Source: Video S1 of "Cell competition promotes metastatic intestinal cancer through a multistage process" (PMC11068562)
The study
The authors grow mouse liver cells and mouse intestinal cancer cells together in 3D culture, as a model of liver metastasis, and examine how the two populations affect each other.

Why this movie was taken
To follow wild-type liver cells live, alone or together with cancer cells. Left panel ("WT pure"): organoids of wild-type liver progenitor (cholangiocyte) cells only. Right panel ("Mixed"): organoids made by aggregating clumps of these liver cells with small-intestinal cancer cells (Apc and Trp53 mutant, oncogenic Kras G12D). Magenta is membrane tdTomato, marking wild-type liver cells; green is Dendra2, marking cancer cells; cyan is the nuclear label histone H2B-Cerulean3, used to track and count nuclei. The colours are not labelled in the frames and are taken from the text. The images are probably maximum projections of spinning-disc confocal stacks (20x objective, 5 µm steps), as in the matching figure. One frame every 5 h; printed clock from 0 to 70 h. No scale bar is visible in the frames seen.

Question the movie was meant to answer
How do the wild-type liver cells behave over about three days in pure organoids and in mixed organoids?

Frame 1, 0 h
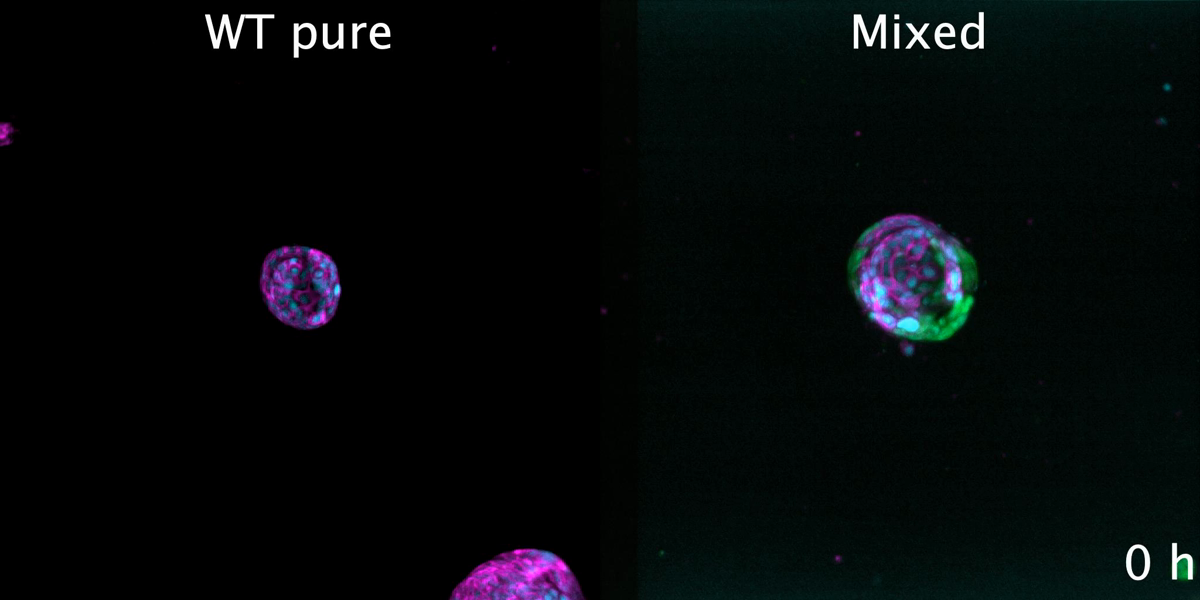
Wild-type cholangiocyte progenitors normally build hollow spheres: a polarised epithelium around a lumen, which grows as cells divide and fluid is pumped inward. In the mixed organoid they share this structure with intestinal cancer cells, whose Apc loss turns on Wnt signalling, whose Kras G12D drives growth signalling, and whose Trp53 loss weakens arrest and death responses. The movie asks whether wild-type cells keep expanding beside such neighbours, or stall, die or are displaced, with the pure organoid as the reference for what they do alone.

At the start, wild-type cells look established in both settings. The central pure organoid is small and rounded, with closely spaced H2B nuclei outlined by membrane tdTomato; a larger one lies partly outside the field. The mixed organoid is already one chimeric body, probably with a lumen, though projection overlays its near and far walls. Wild-type cells make up much of it, while Dendra2 cancer cells form a thick arc on one side and thinner stretches along the rim, so the two populations already touch. One very bright H2B patch near this border could be a condensed nucleus or overlapping nuclei. A small wild-type body just outside may be a shed cell, but one frame cannot show that. The mixed organoid starts larger, so each should be compared with its own beginning.

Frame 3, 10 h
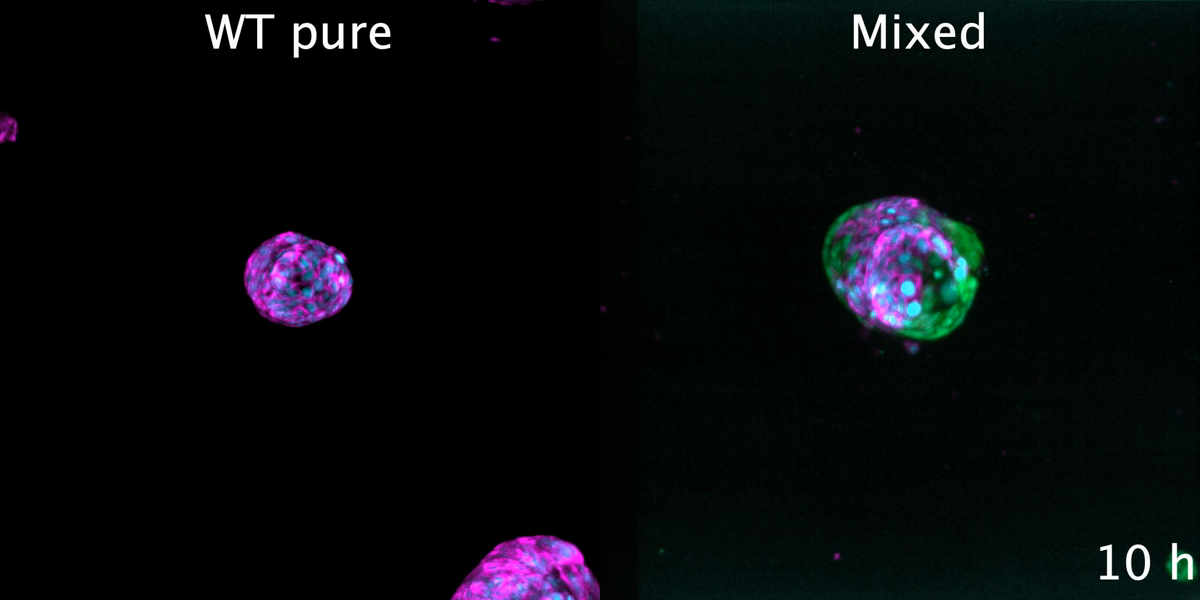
The pure organoid is expanding as an epithelium. Its diameter rises by about a fifth over 10 h, in both 5 h steps, and the larger neighbour also extends further into view. H2B nuclei stay closely packed, which fits cell division keeping pace with growth rather than fluid pressure merely stretching a fixed set of cells, although no mitosis can be resolved at this interval.

The mixed organoid widens by slightly less, about 17%, and both of its populations contribute. Dendra2 cancer cells form broader outer regions on opposite sides, while the tdTomato area also grows, by roughly a quarter to a third. The two supply similar shares of the new projected wall, so the wild-type cells show no sign yet of stalling beside cancer cells. Tilting of the organoid, which brings wall from the rim into view, could account for part of the gain.

The bright H2B patch gives way to two separate round bodies near the cancer border, so it probably held several nuclei. A tdTomato outline rings the clearer one, which suggests a rounded wild-type cell, perhaps stressed or shed into the lumen, though healthy rounded cells remain possible. The small external body persists without clear growth.

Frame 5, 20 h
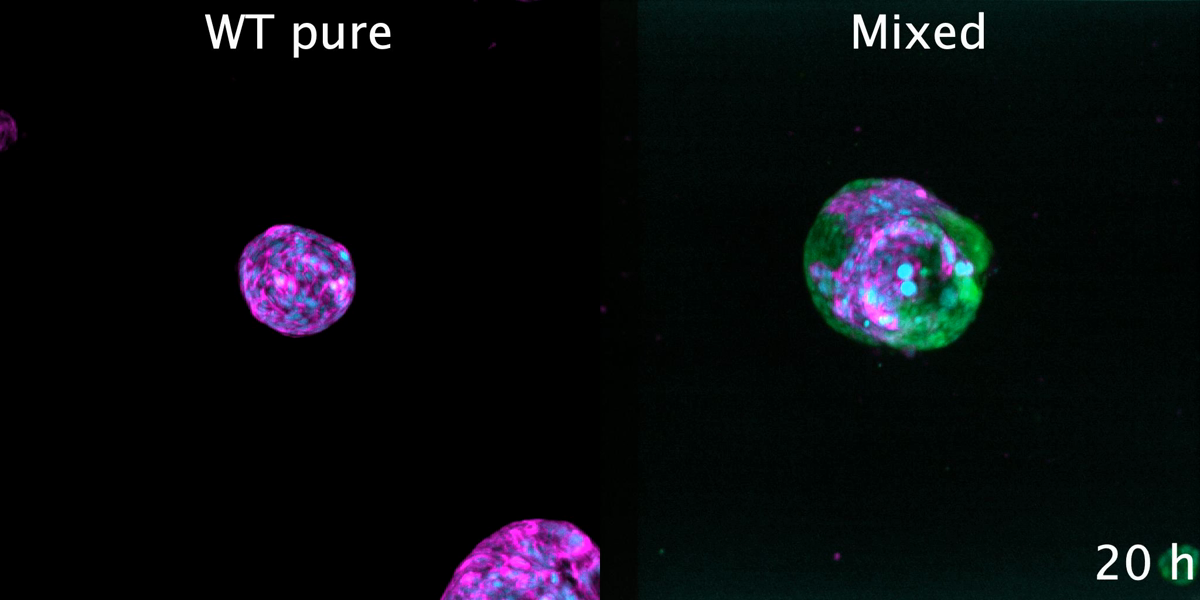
The wild-type cells are still expanding inside the mixed organoid, but cancer cells are dividing up their territory. The organoid widens by just under a fifth, and the tdTomato area grows by roughly a third, so the wild-type share of the wall falls little. Meanwhile a Dendra2 region opposite the original arc broadens through both 5 h steps, leaving a clear gap between two parts of the wild-type sheet. Cancer cell division probably spreads this patch, pushing wild-type cells apart or filling wall that opens as the sphere expands. Slight rotation could exaggerate the gap, and loss of wild-type cells is not shown.

The two round H2B bodies persist but draw a little closer together and shift relative to the surrounding wall, which fits rounded wild-type cells that are loose in the lumen, or rearranging within the epithelium. They do not fragment, so death remains unproven. At the far cancer border, bright H2B nuclei sit in a notch between two cancer lobes, perhaps squeezed there.

The pure organoid grows somewhat more slowly (about 14% in diameter) and rounds up, consistent with an intact epithelium inflated by lumen pressure.

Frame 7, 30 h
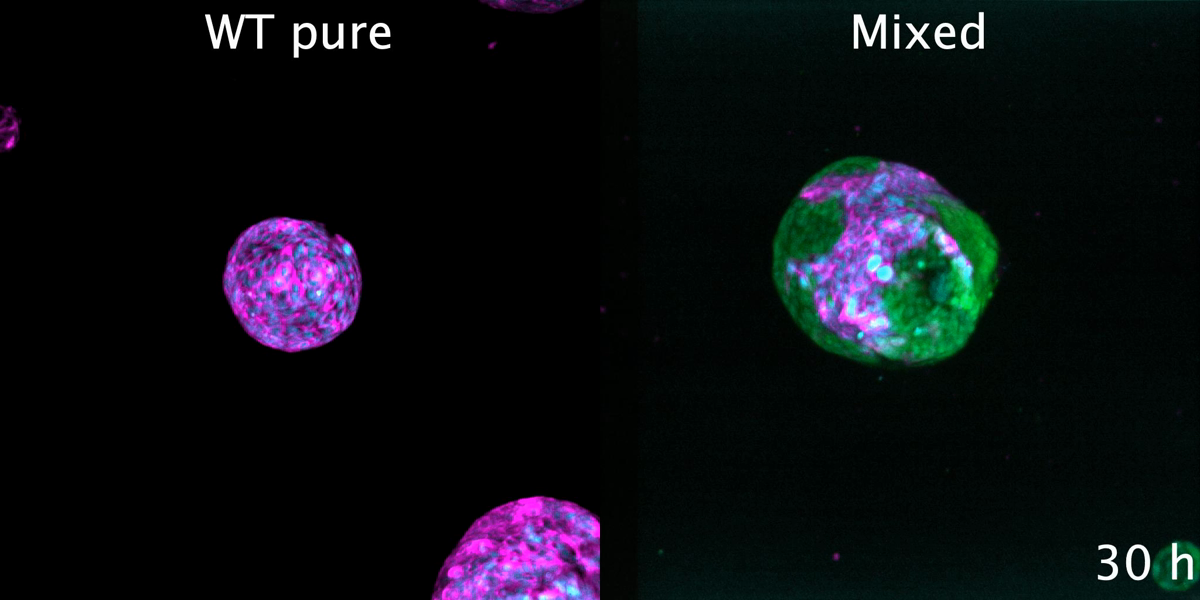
The two organoids now widen at similar rates, by just under a fifth each over 10 h, but different cells account for it. In the pure organoid, wild-type cells keep a continuous, closely nucleated epithelium over the larger sphere, so division probably continues alongside lumen inflation. Its growth has picked up again, so the earlier slowing was not a lasting stall. A small notch deepens beside a bulge with a bright H2B nucleus, perhaps a local fold.

In the mixed organoid, cancer cells now gain about three quarters of the new projected wall. The wild-type cells still add area, roughly a fifth, but this is only about half the relative gain of the pure organoid, so they begin to lag. Their territory is also reshaped: as the Dendra2 regions on both sides broaden, the part that ringed the centre becomes a band between them plus a thin strip of bright nuclei along the far cancer border. Wild-type cells have probably been displaced or squeezed there, although tilt could alter what overlaps in projection, and death is not shown.

The two round H2B bodies stay paired and intact, now lying over the wild-type band. Loose luminal cells or cells attached to the band would both fit, but their persistence weakens the case for rapid death.

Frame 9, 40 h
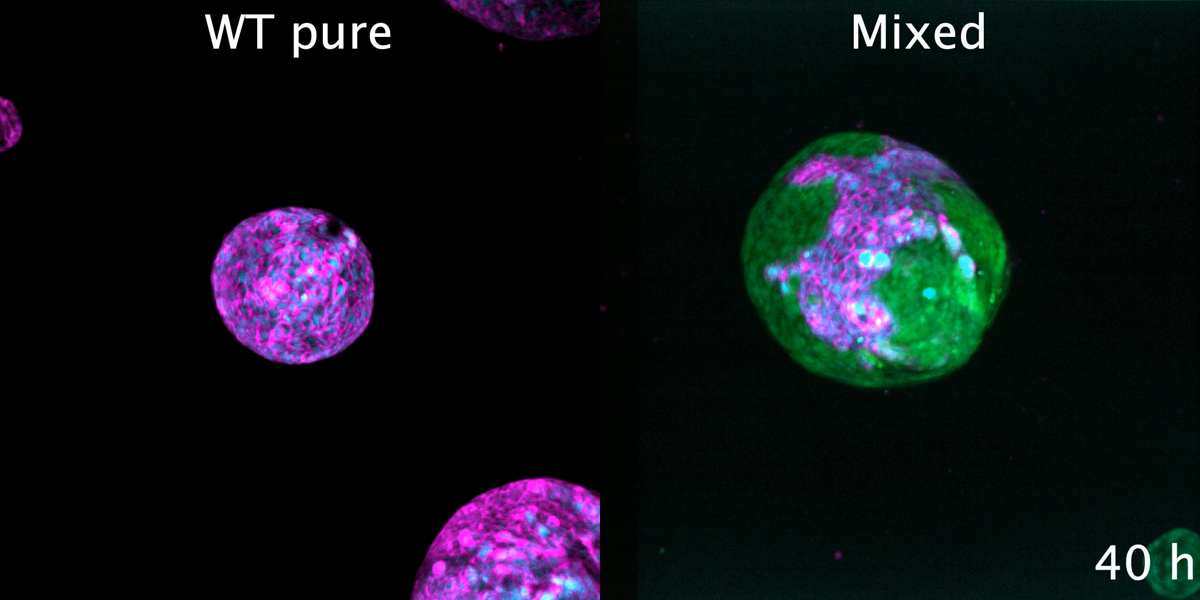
The wild-type cells keep expanding in both settings, but beside cancer cells the organoid outgrows them. The pure organoid widens by about 17% and the mixed one by nearly a fifth. In the pure one, the wild-type epithelium remains closely nucleated, and its notch now looks like a small dark pit, perhaps a fold.

In the mixed organoid, Dendra2 cancer cells supply about 70% of the new wall and fill the dark hollow inside their lobe. The wild-type band still gains roughly a quarter in area and shows closely fitted tdTomato outlines, so it survives as a growing, cohesive epithelium; its share of the organoid nevertheless falls to about two fifths. Slower division, or division partly offset by loss, could explain the lag. At its edges the band frays: the strip along the far cancer border thins into two separate bright bodies, and a small cluster juts into cancer territory by a narrow bridge.

In the former hollow, a dim, diffuse H2B signal becomes a small, bright, isolated body. This could be a condensing, dying nucleus, or one moving into focus. The older pair persists without fragmenting.

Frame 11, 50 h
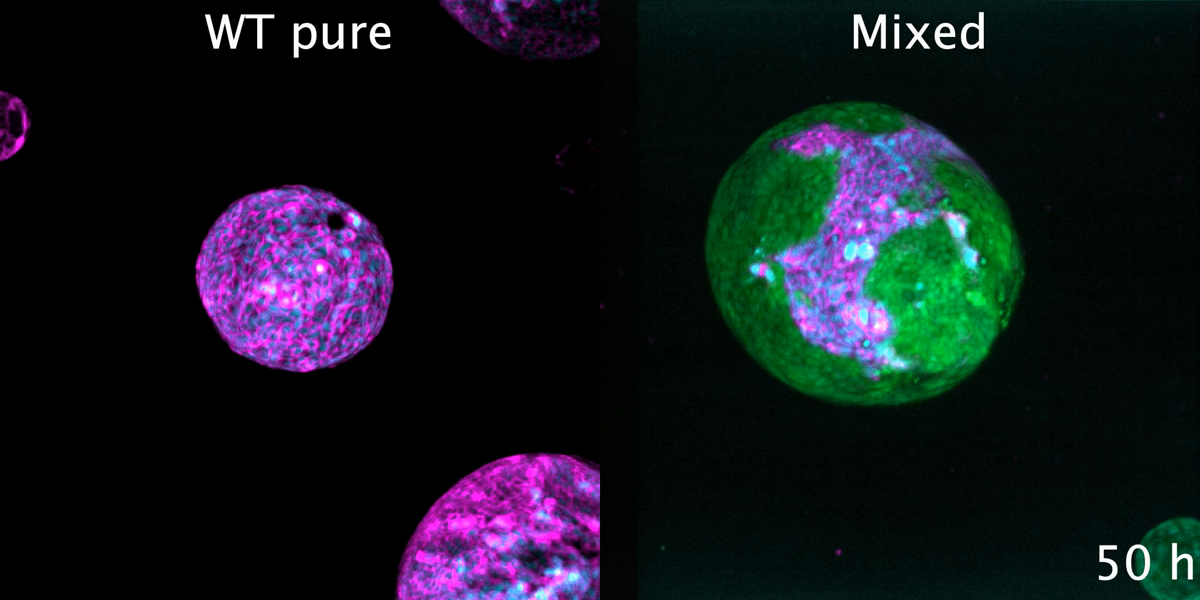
Cancer cells now supply about 85% of the mixed organoid's new wall, and wild-type growth there is slowing. Both organoids widen by nearly a fifth, which means about 40% more area for the pure epithelium, whereas the wild-type territory in the mixed one gains only 10–15%. The mixed organoid is therefore not failing to grow; its wild-type compartment is lagging. The contrast with the pure organoid fits a local effect of cancer neighbours, perhaps crowding, altered signalling or loss that offsets division.

The wild-type band remains cohesive, but its edges lose ground. The two H2B-bright bodies along the far cancer border now hang from it by a thin strip. The jutting cluster draws into a compact group, almost parted from a pointed tip of the band, and small H2B specks lie beside it at 50 h; these may be fragments of a dying nucleus. A small pocket of Dendra2 signal also opens within the upper band, so cancer cells may be growing inside wild-type territory, unless they lie on the opposite wall. The isolated H2B body in the cancer lobe shrinks but stays bright, as a condensed nucleus might, and a second spot appears near it. The older pair persists.

In the pure organoid, the dark pit becomes a sharp, round hole enclosed by epithelium, so my fold reading looks less likely; a vacuole, wall gap or opaque inclusion is possible.

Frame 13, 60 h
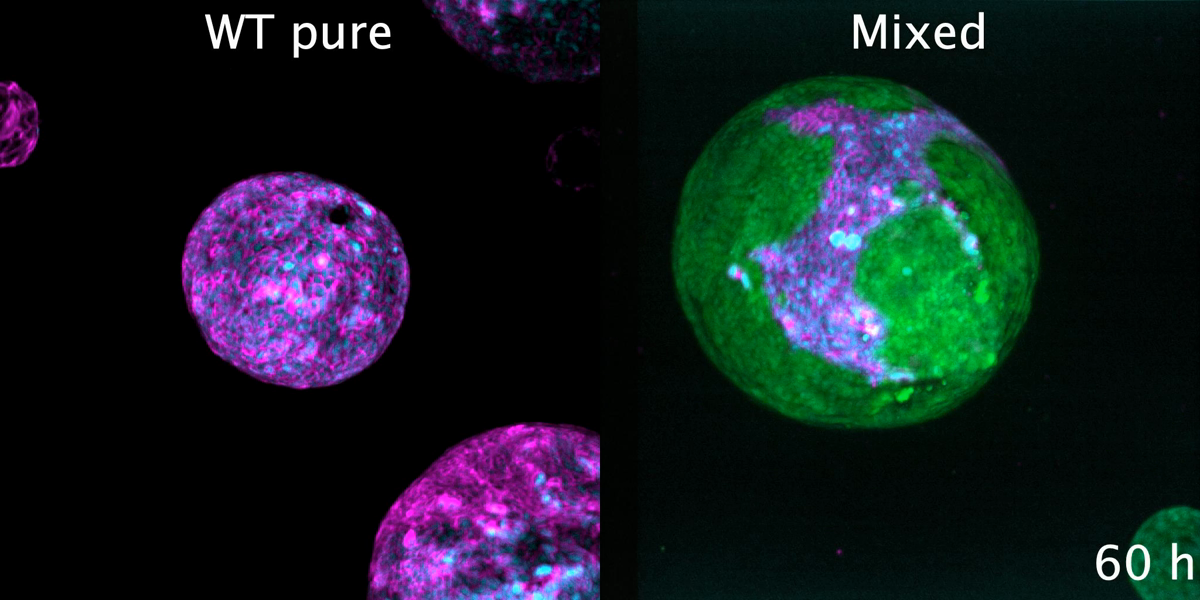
The cancer cells are now breaking up the edges of the wild-type territory while its core holds. Both organoids widen by about 16%, steadily through both 5 h steps. In the mixed one, Dendra2 lobes gain nearly 90% of the new wall, especially the far lobe flanking the upper wild-type band. The band lengthens and gains about a tenth in area, against about a third for the pure epithelium, while its waist narrows slightly, so its cells are probably being stretched or rearranged along the band by the expanding lobes as well as adding little new area.

The jutting cluster is cut off from the band by 55 h and remains at 60 h as two H2B-bright bodies with tdTomato between them, stranded among cancer cells. The strip along the far border breaks into a line of bodies and small beads. Pulling apart, extrusion or death could each explain this; in mixed intestinal organoids, wild-type cells are extruded with active caspase-3, at the cancer border and deeper among wild-type cells [PMC8278394]. The Dendra2 pocket within the upper band persists as a distinct island. A small H2B spot remains in the cancer lobe, and the round pair stays intact.

The pure epithelium expands with nuclei still closely spaced, favouring continued division, and its dark hole enlarges roughly in proportion to the organoid.

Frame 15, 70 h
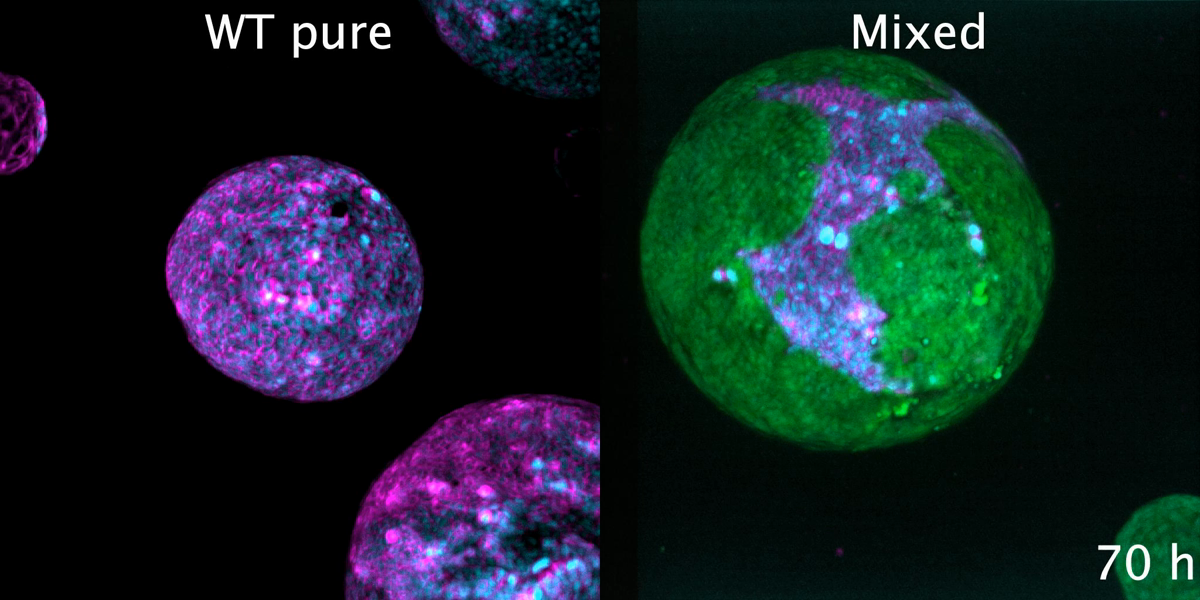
The wild-type cells end the movie still expanding alone, but their territory beside cancer cells has stopped growing and is being pinched. Both organoids widen by about 12% in 10 h, slightly less than before, so slower growth now is not specific to the mixed one. There, Dendra2 cancer cells gain essentially all the new wall, while the wild-type area is flat or slightly smaller. Two lobes press in from opposite sides and narrow the band's waist by about a fifth, the cancer pocket in the upper band almost meets the adjoining lobe, and the lobe also flattens a bulge of wild-type cells lower down. The band stays cohesive, with dense H2B nuclei. Survival with little net division is the simplest reading, but division balanced by loss, or cells packing more tightly, still fits; only nuclear counts would separate them.

The outliers do worse. By 65 h the far-border group has lost its strip to the band, and at 70 h two bright bodies remain there. The stranded cluster is still a pair of H2B-bright bodies joined by tdTomato, so it has not been cleared. The small H2B spot in the cancer lobe is fainter but present, and the round pair persists at the waist.

In the pure organoid, nuclei stand out more because tdTomato dims while H2B holds steady; nuclear spacing is about the same, so the larger surface probably contains more cells rather than stretched ones. Its hole remains stable.

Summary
Wild-type liver progenitors form a closed epithelium, probably around a fluid-filled lumen, that enlarges through cell division and inflation. In the pure organoid they did this throughout: its diameter rose nearly threefold and its projected area almost ninefold from 0 to 70 h. H2B nuclei kept a similar spacing from 20 to 70 h, so cell number probably rose with area.

The mixed organoid widened slightly more, about 3.2-fold, but its composition changed. Wild-type cells covered a little over half of it at 0 h and about half at 20 h, then about 40% at 40 h, 27% at 60 h and 20% at 70 h. This was a gradual lag, not an immediate block. Until 20 h the tdTomato area grew almost as fast as the pure organoid; from 20 to 40 h it gained about half, while the pure organoid nearly doubled; from 40 to 60 h it gained about a quarter; after 60 h it stopped. Overall it grew about threefold, less certain at the start because near and far walls overlap in projection. From 40 h cancer lobes pinched the band, and outlying wild-type groups were cut off.

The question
The movie answers it largely. Alone, wild-type cells expand throughout. Beside cancer cells they first expand too, then slow and plateau, surviving as a cohesive band while cancer cells take nearly all the new wall.

Because the mixed organoid as a whole grows well, general culture failure is unlikely. The frames do not show whether wild-type cells divide less, die more or are compressed. The same paper's FUCCI movie, of a different organoid, favours reduced division: wild-type nuclei with what is presumably the S-G2-M reporter fall from a majority at 0 h to almost none by 70 h in the mixed organoid, while about half keep it in the pure one. In another mixed organoid from the paper nearly all tdTomato area is lost by 70 h, so the outcome varies and the organoid here is a mild case. One mixed organoid with a larger starting size, viewed in projection, also limits generalisation.

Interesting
1. Cancer lobes bulge with rounded borders into the wild-type band, whose waist narrows by about a third from 40 to 70 h, mostly after 60 h, although the whole organoid is expanding. This could mean higher cancer pressure or tension along the shared border. I am confident of the shape, unsure of the cause. Laser cuts at the border, or inhibiting myosin, would test it.

2. Small wild-type outliers do worse than the band: the jutting cluster at 40 h is compact, with H2B specks beside it, at 50 h and cut off by 55 h, yet two bright bodies remain there at 70 h. Cells with more cancer contact may be preferentially eliminated; in mixed intestinal organoids wild-type cells are extruded with active caspase-3 [PMC8278394]. I am moderately sure of the pattern, but death is unproven. A live caspase reporter, scored against cancer contact and patch size, would test it.

3. Two round, bright H2B bodies persist from 10 to 70 h, with tdTomato outlines when they can be resolved, so they are probably whole wild-type cells. They shift early, then stay at the waist of the band, so they may be attached rather than loose in the lumen. I am confident they persist, but not whether they are alive. Single optical sections with a viability dye would show both.

